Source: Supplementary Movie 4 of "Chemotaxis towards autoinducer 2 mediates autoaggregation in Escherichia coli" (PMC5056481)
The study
The authors load liquid suspensions of E. coli W3110 into small channels, leave them without shaking, and film free cells and cell clumps. They test what swimming, chemotaxis, surface adhesins and the secreted signal autoinducer 2 do in clumping.

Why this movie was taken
It shows a late time point, about 210 min into incubation, in a series following the suspension over hours. According to the text the cells are wild type. In most of the paper's experiments they carry a plasmid that keeps the surface adhesin antigen 43 switched on. Cells were grown at 37 °C, resuspended in tryptone broth and filmed at room temperature. Single panel, phase contrast, 10x objective, no fluorescent marker. Frames are 2 s apart, so 20 frames cover about 40 s. The paper gives a field of about 1.2 × 0.72 mm for its kinetics recordings, which would be about 1 µm per pixel here. No clock or scale bar is printed. Cell density for this movie is not stated.

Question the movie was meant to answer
At this late time, what are the individual cells and any clumps doing?

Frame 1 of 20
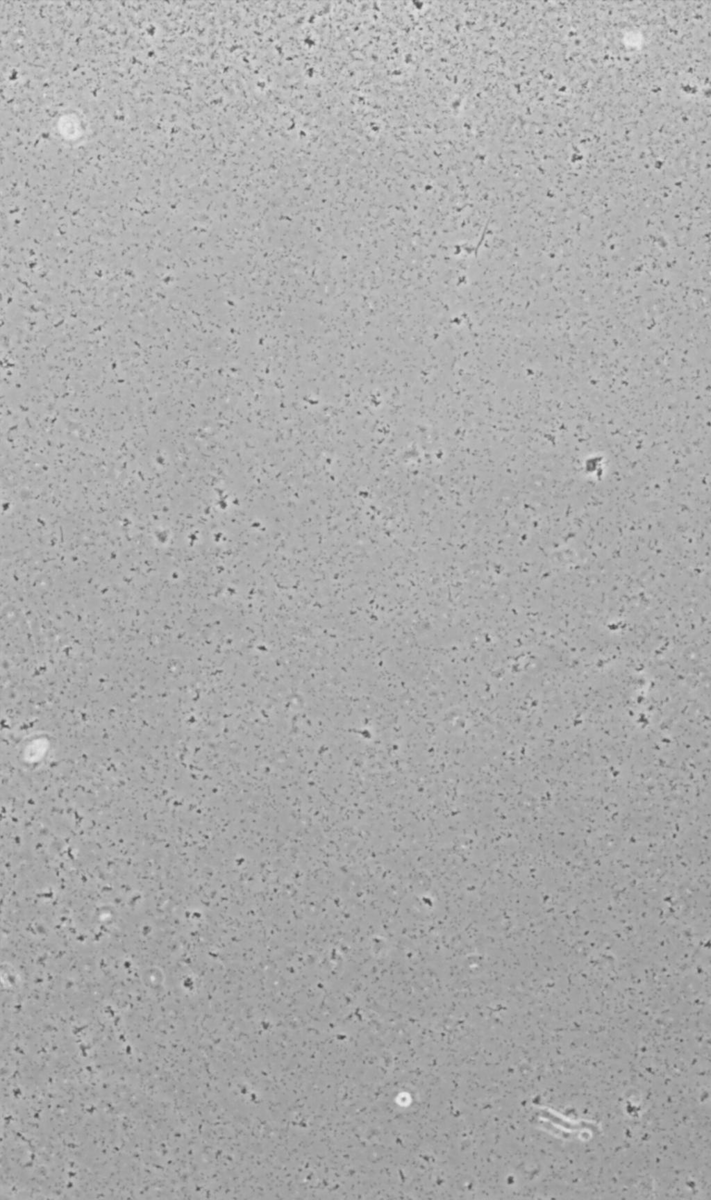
Wild-type E. coli sit in an unstirred suspension, where clumping depends on how often cells meet and whether they stick. From other work, rotating flagella propel the cells in runs and tumbles, and chemoreceptors bias those runs up attractant gradients. Antigen 43 on one cell binds antigen 43 on another, holding them together once they touch. The cells also make autoinducer 2 with LuxS and sense it as an attractant through the binding protein LsrB and the receptor Tsr, so a clump that releases it could draw in free swimmers. The cells later import and break down the signal through the Lsr system. The experiment asks how these parts stand after about 210 minutes.

At this moment the population is largely dispersed: most of the phase-dark bodies are about the size of single cells or pairs, with scattered irregular clumps, mostly around 5–15 µm across, among them. No clump dominates or has cleared its surroundings of free cells. That could mean that earlier aggregates have come apart, that they have settled out of this focal plane, or that few ever formed; one frame cannot decide. Nor can it show whether the cells still swim. Weakened recruitment, through spent oxygen or nutrients or removal of autoinducer 2, is my guess to test against the coming frames.

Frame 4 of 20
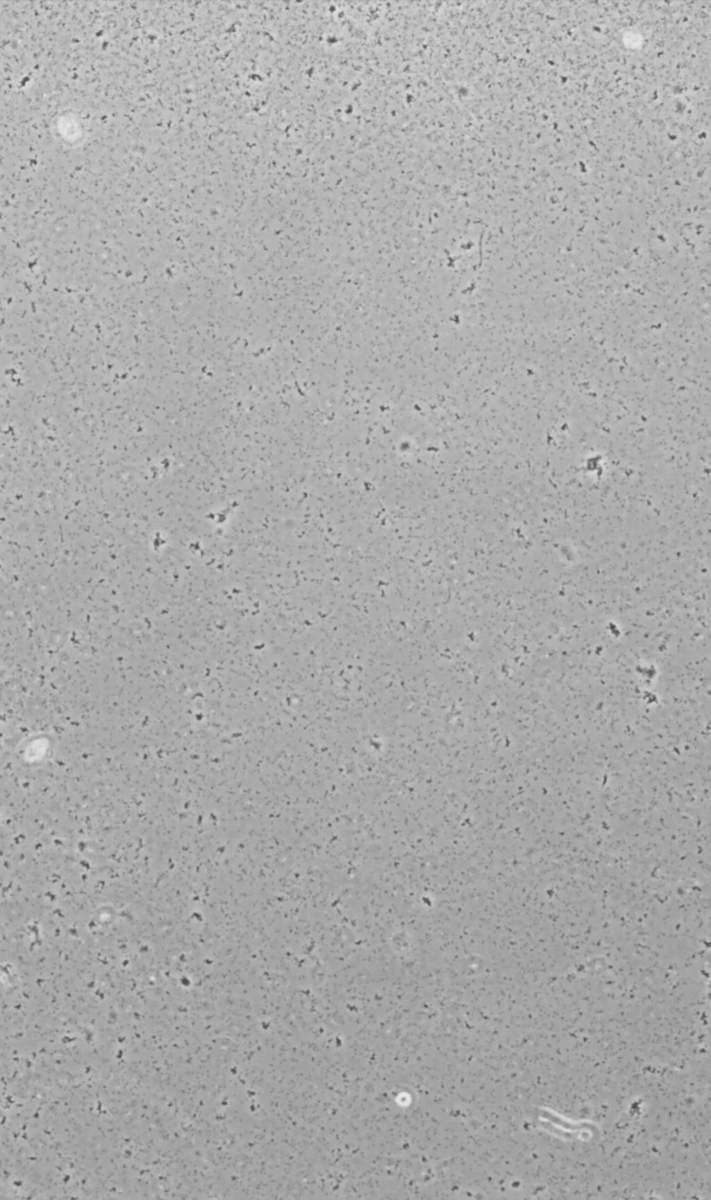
The cells are probably still swimming. Over these 6 s the small bodies reshuffle so thoroughly that most cannot be followed from one frame to the next, while Brownian motion should move a single cell only about 1–2 µm in 2 s. They share no common direction, so bulk flow alone is a poor explanation. Flagellar rotation needs proton motive force, so cells completely out of energy become less likely, though reduced recruitment remains possible.

Many small clumps also shift and turn, probably pushed by attached swimmers or by flows that free swimmers stir up. One pale, out-of-focus clump turns dark as it comes into focus, so clumps also move in depth. A few compact clumps hold their places, perhaps resting on or stuck to the channel surface. Bodies larger than about 30 µm² number 101 at the start and 117 now, close to the frame-to-frame scatter, so growth or break-up cannot yet be called. Encounters must be frequent, but 6 s is too short to tell how often they end in capture.

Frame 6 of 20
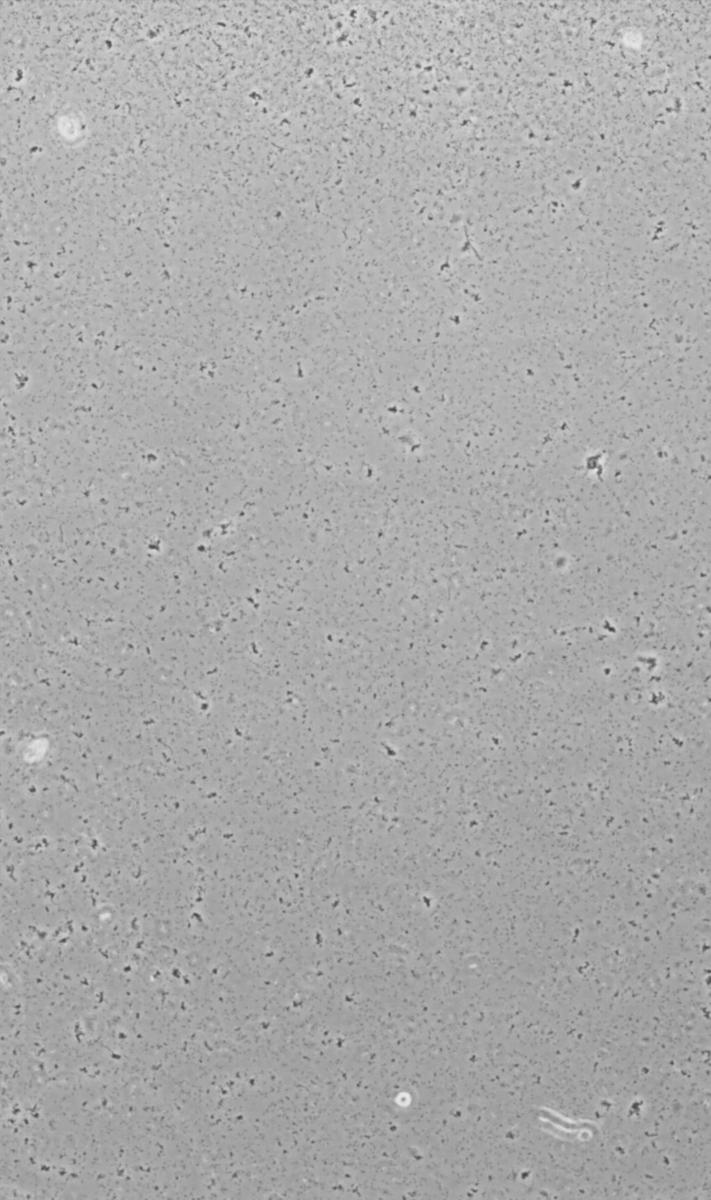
The small clumps look loosely built and easily rearranged. Over these 4 s, one compact clump in the lower left first broadens, then appears as two dark bodies side by side. Another, left of centre, goes from a tight branched shape to paler, separate-looking parts. This could be cells letting go, if motile cells or the flows they stir pull on weak bonds. A clump turning on its side, tilting out of focus or being passed by a neighbour would look much the same, so I would not call it dispersal yet.

Other clumps keep moving in depth: two pale ones sharpen and darken as they enter the focal plane, so clump counts at one level are unreliable. The large clump right of centre stays put and intact, with no visible build-up of cells around it. A thread-like body, probably a filamentous cell that has grown without dividing, bends and turns. Free cells still reshuffle between frames and the population stays mostly dispersed, although bodies larger than about 30 µm² are now slightly more numerous than at the start, about 120 against 100. That small rise could be joining or clumps arriving from another depth.

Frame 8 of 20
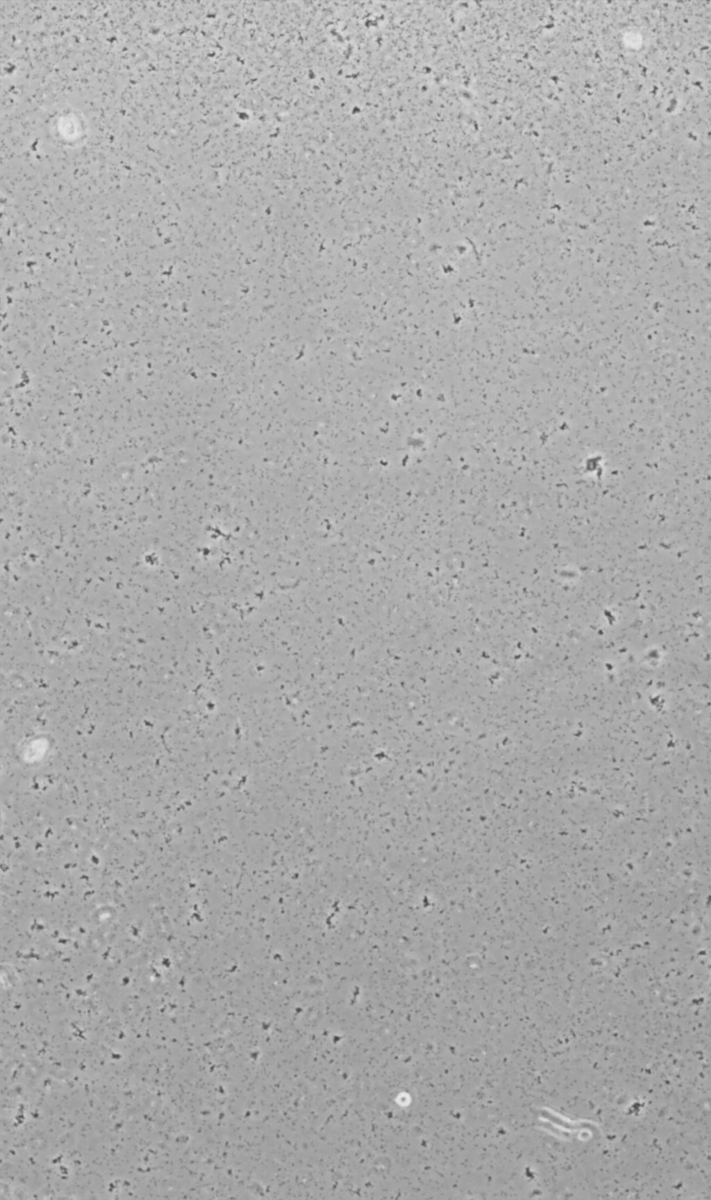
Small clumps are still meeting at this late stage. Just left of the midline, below centre, one small body has a second beside it after 2 s, and by 4 s the site holds an irregular chain about 25 µm long. This would fit adhesin-mediated capture, with antigen 43 a candidate if these cells express it. A loose clump rotating into the focal plane, or bodies passing or overlapping in depth, would look similar, so the chain must persist to count as growth.

Elsewhere the clumps mainly turn and shift in depth. One right of centre loses its dark core and becomes a pale smear while moving about 15 µm, so its fading is better read as leaving focus than as falling apart. The largest clump keeps its place and shape, again without visible gathering of cells around it. Free cells keep reshuffling and most bodies are still cell-sized, but the in-focus population is slowly shifting: about 130 bodies now exceed 30 µm², against about 100 at the start. Whether that is joining or arrival from other depths cannot be told at one focal level.

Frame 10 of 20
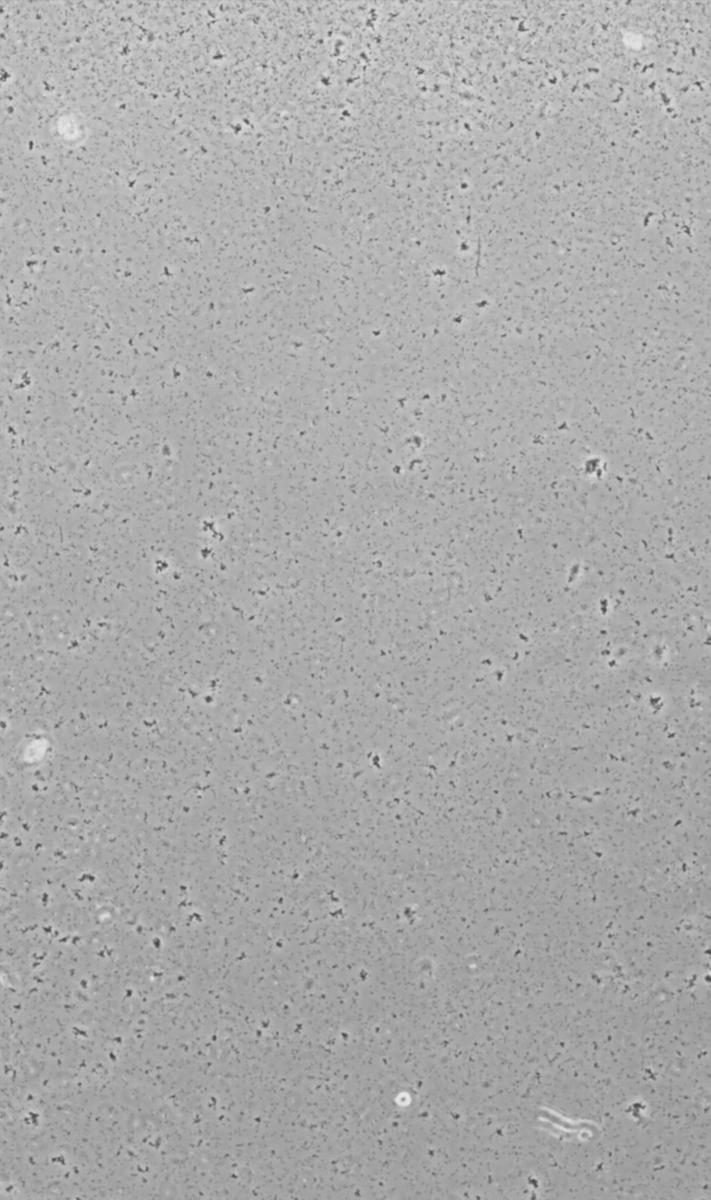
The swimmers are probably turning the clumps as well as moving themselves. A compact clump in the right half, below the largest one, swings through roughly a quarter turn in each 2 s step, and another just below centre also reorients. Thermal motion should turn a body about 10 µm across by only several degrees in that time, so attached flagellated cells or flows from nearby swimmers are the likelier drive. Both clumps stay coherent, so their bonds seem to withstand these forces, at least briefly.

The earlier chain has opened into two bodies about 10 µm apart, so the case for firm capture there weakens, though a link too thin or too deep to see could remain. The loose clump left of centre keeps its parts together, which weakens the case for cells letting go. The pale smear right of centre darkens again, supporting a focus change rather than disintegration. The filamentous cell straightens. Free cells remain abundant around the unchanged largest clump, with no visible recruitment.

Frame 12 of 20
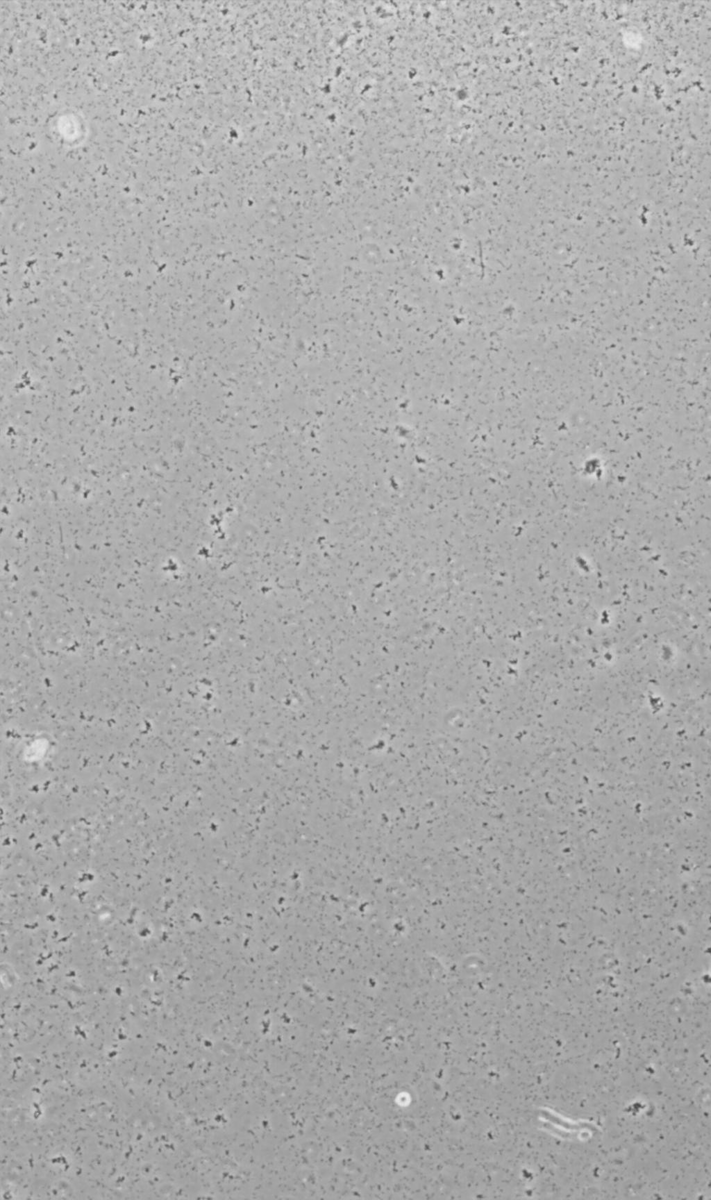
The suspension still looks like motile cells in frequent contact, and not every contact ends in capture. At the site of the possible chain, one body has stayed where it was throughout, while the other has probably moved on and now lies more than 20 µm away. This looks like one clump passing another, so either too few adhesin bonds formed to hold them or the two were at different depths.

Right of centre, a loose group of small bodies drifts and rearranges for 4 s; two end up close or touching, but the group does not pack into one clump. Proximity alone therefore seems insufficient for rapid capture, perhaps because adhesin contacts are few or short-lived, though depth could still separate them.

The compact clump below the largest one swings sideways and back upright while staying whole, so its internal bonds hold. The pale smear above it sharpens into a dark elongated body, confirming it had left focus, while a clump near the centre fades. The largest clump remains unchanged, without visible recruitment. Over the field, however, bodies larger than about 30 µm² have risen to about 150 from about 100 at the start, so clumps are accumulating at this level by joining, by arrival from other depths, or both.

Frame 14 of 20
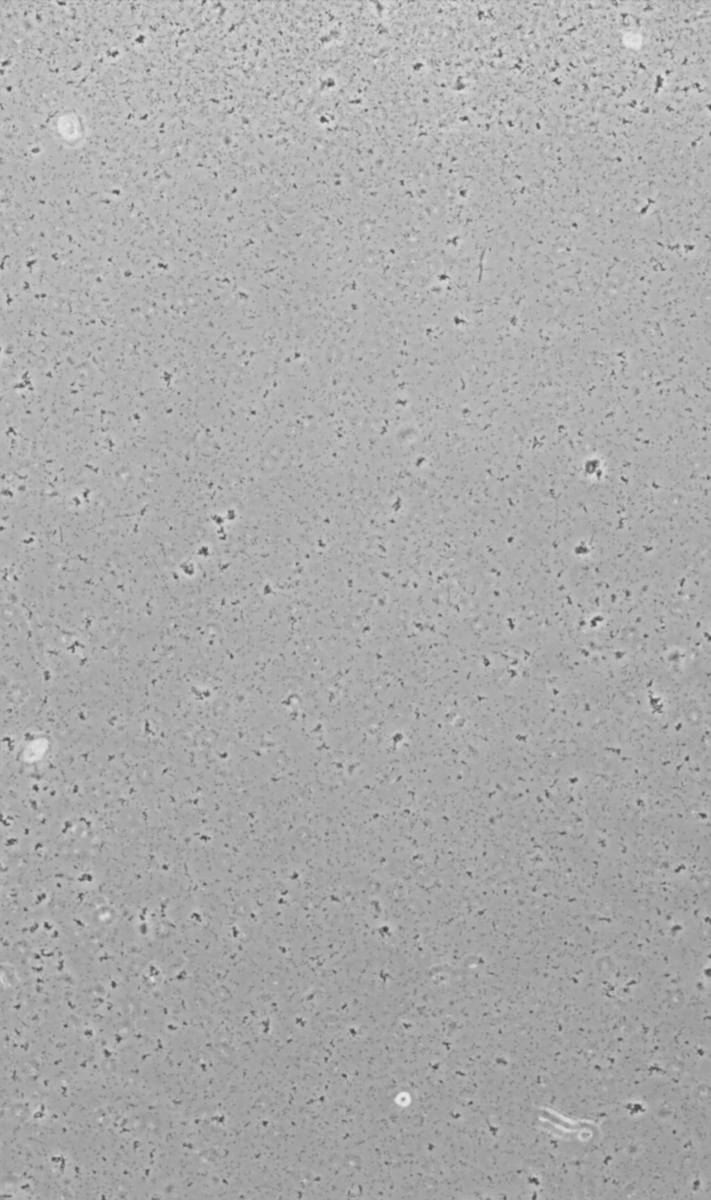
Swimming cells are probably carrying small clumps through the suspension, so encounters can occur between clumps as well as single cells. Left of centre, one compact clump moves steadily about 14 µm in 4 s towards a neighbour that barely moves. Another, just below centre, shifts a similar distance as its branched outline becomes compact, probably by turning. Brownian motion should move bodies this size only about 1 µm in that time, and the still neighbour makes uniform flow unlikely, leaving attached swimmers or local stirring. The approaching clump has not touched its neighbour, so this is not yet joining.

Just above that pair, an irregular clump now shows separate dark parts, which fits loose bonds, but tilting could look the same. The compact clump below the largest one has again turned from upright to sideways. The loose group near it still has not packed together. The largest clump stays in place without visible recruitment, and free cells still dominate.

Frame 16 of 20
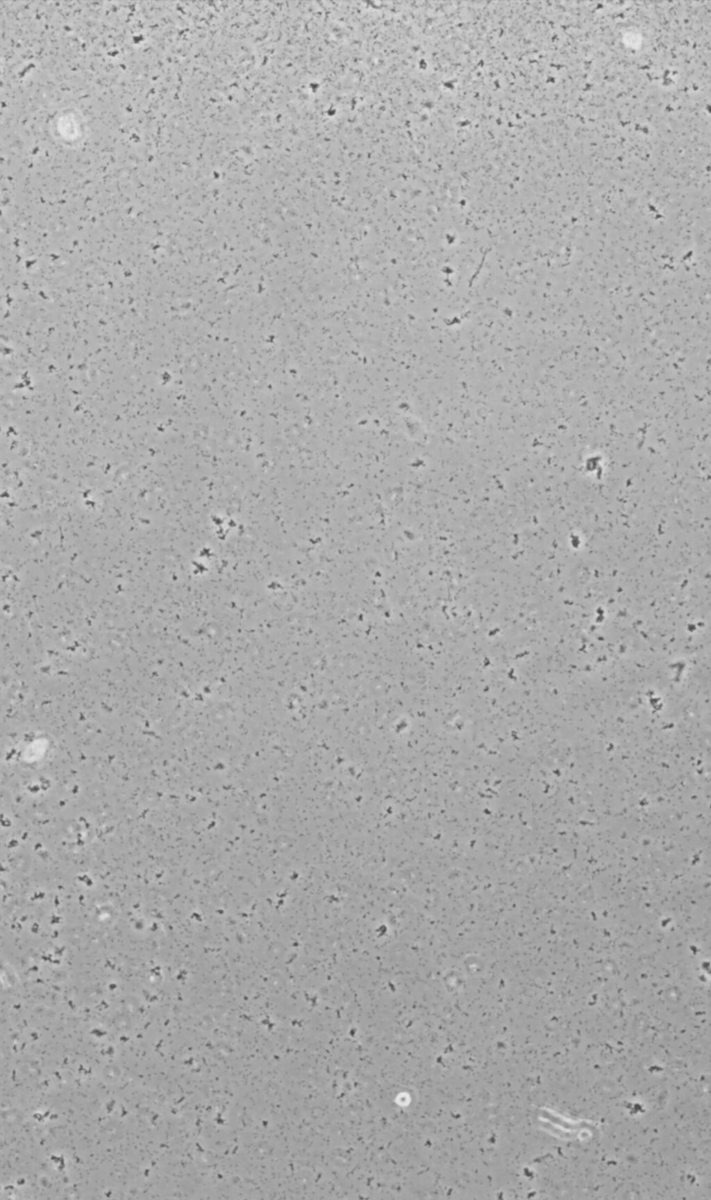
Two clumps are now close enough for adhesion to be tested soon, probably because attached swimmers or local stirring carried one to the other. Left of centre, the approaching clump covers another 10 µm or so in 4 s and ends beside its nearly still neighbour. A gap of about 8 µm remains, so this is an encounter, and only their staying together would show capture.

The irregular clump just above them spreads into several separate-looking dark parts over both 2 s steps. That strengthens the case for loose bonds, though tilting could still expose gaps.

A small body at the edge of the largest clump extends further outwards while the core stays in place. It may be a flexible attached group or a passing neighbour, so recruitment remains unproven. The compact clump below turns upright again, intact. Near the right edge a pale clump sharpens while another near the centre fades, consistent with depth movement. Cell-sized bodies still dominate by number, but they are about a tenth fewer than at the start, while bodies larger than about 30 µm² are about half as many again. The shift fits cells and small clumps joining, with arrivals from other depths probably adding to it.

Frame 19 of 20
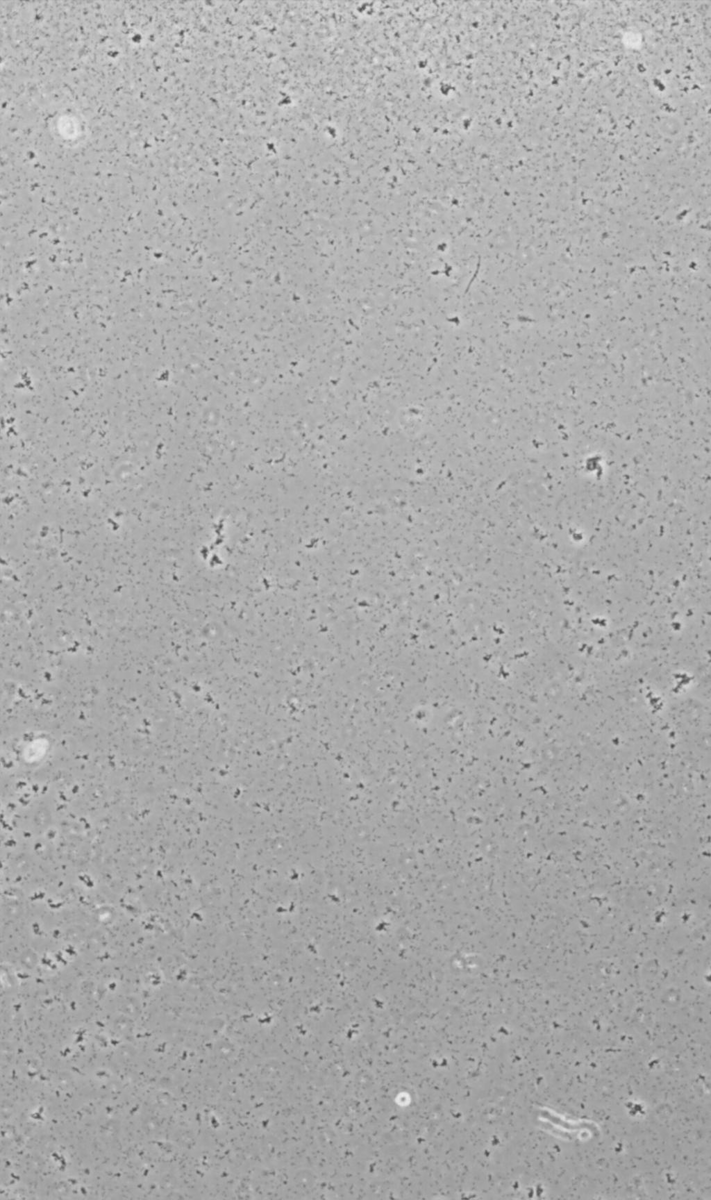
The encounter left of centre is a close contact, but not yet a firm capture. During these 6 s the two clumps briefly merge into one dark body, then swing from one above the other to side by side and again show a gap of about 5 µm. Adhesin bonds could be flexing, or the clumps may be sliding past each other at slightly different depths.

The irregular clump just above them, which had seemed to be opening up, draws into a narrower upright column whose lower end now lies about 10 µm from the pair, with a small body between. Its spreading was therefore reversible, and weakens as evidence of cells letting go; flexible links or turning explain both shapes. The three may be assembling into one loose cluster, though they are not packed together.

Near the right edge, a pale clump comes into focus as a branched body close to another, yet they stay separate. The compact clump just below the largest one fades in place, probably leaving focus. The largest clump still gathers no visible crowd, and cell-sized bodies remain plentiful. The field as a whole keeps its raised number of larger bodies, so growth at this level is spread over many small clumps rather than drawn to the largest.

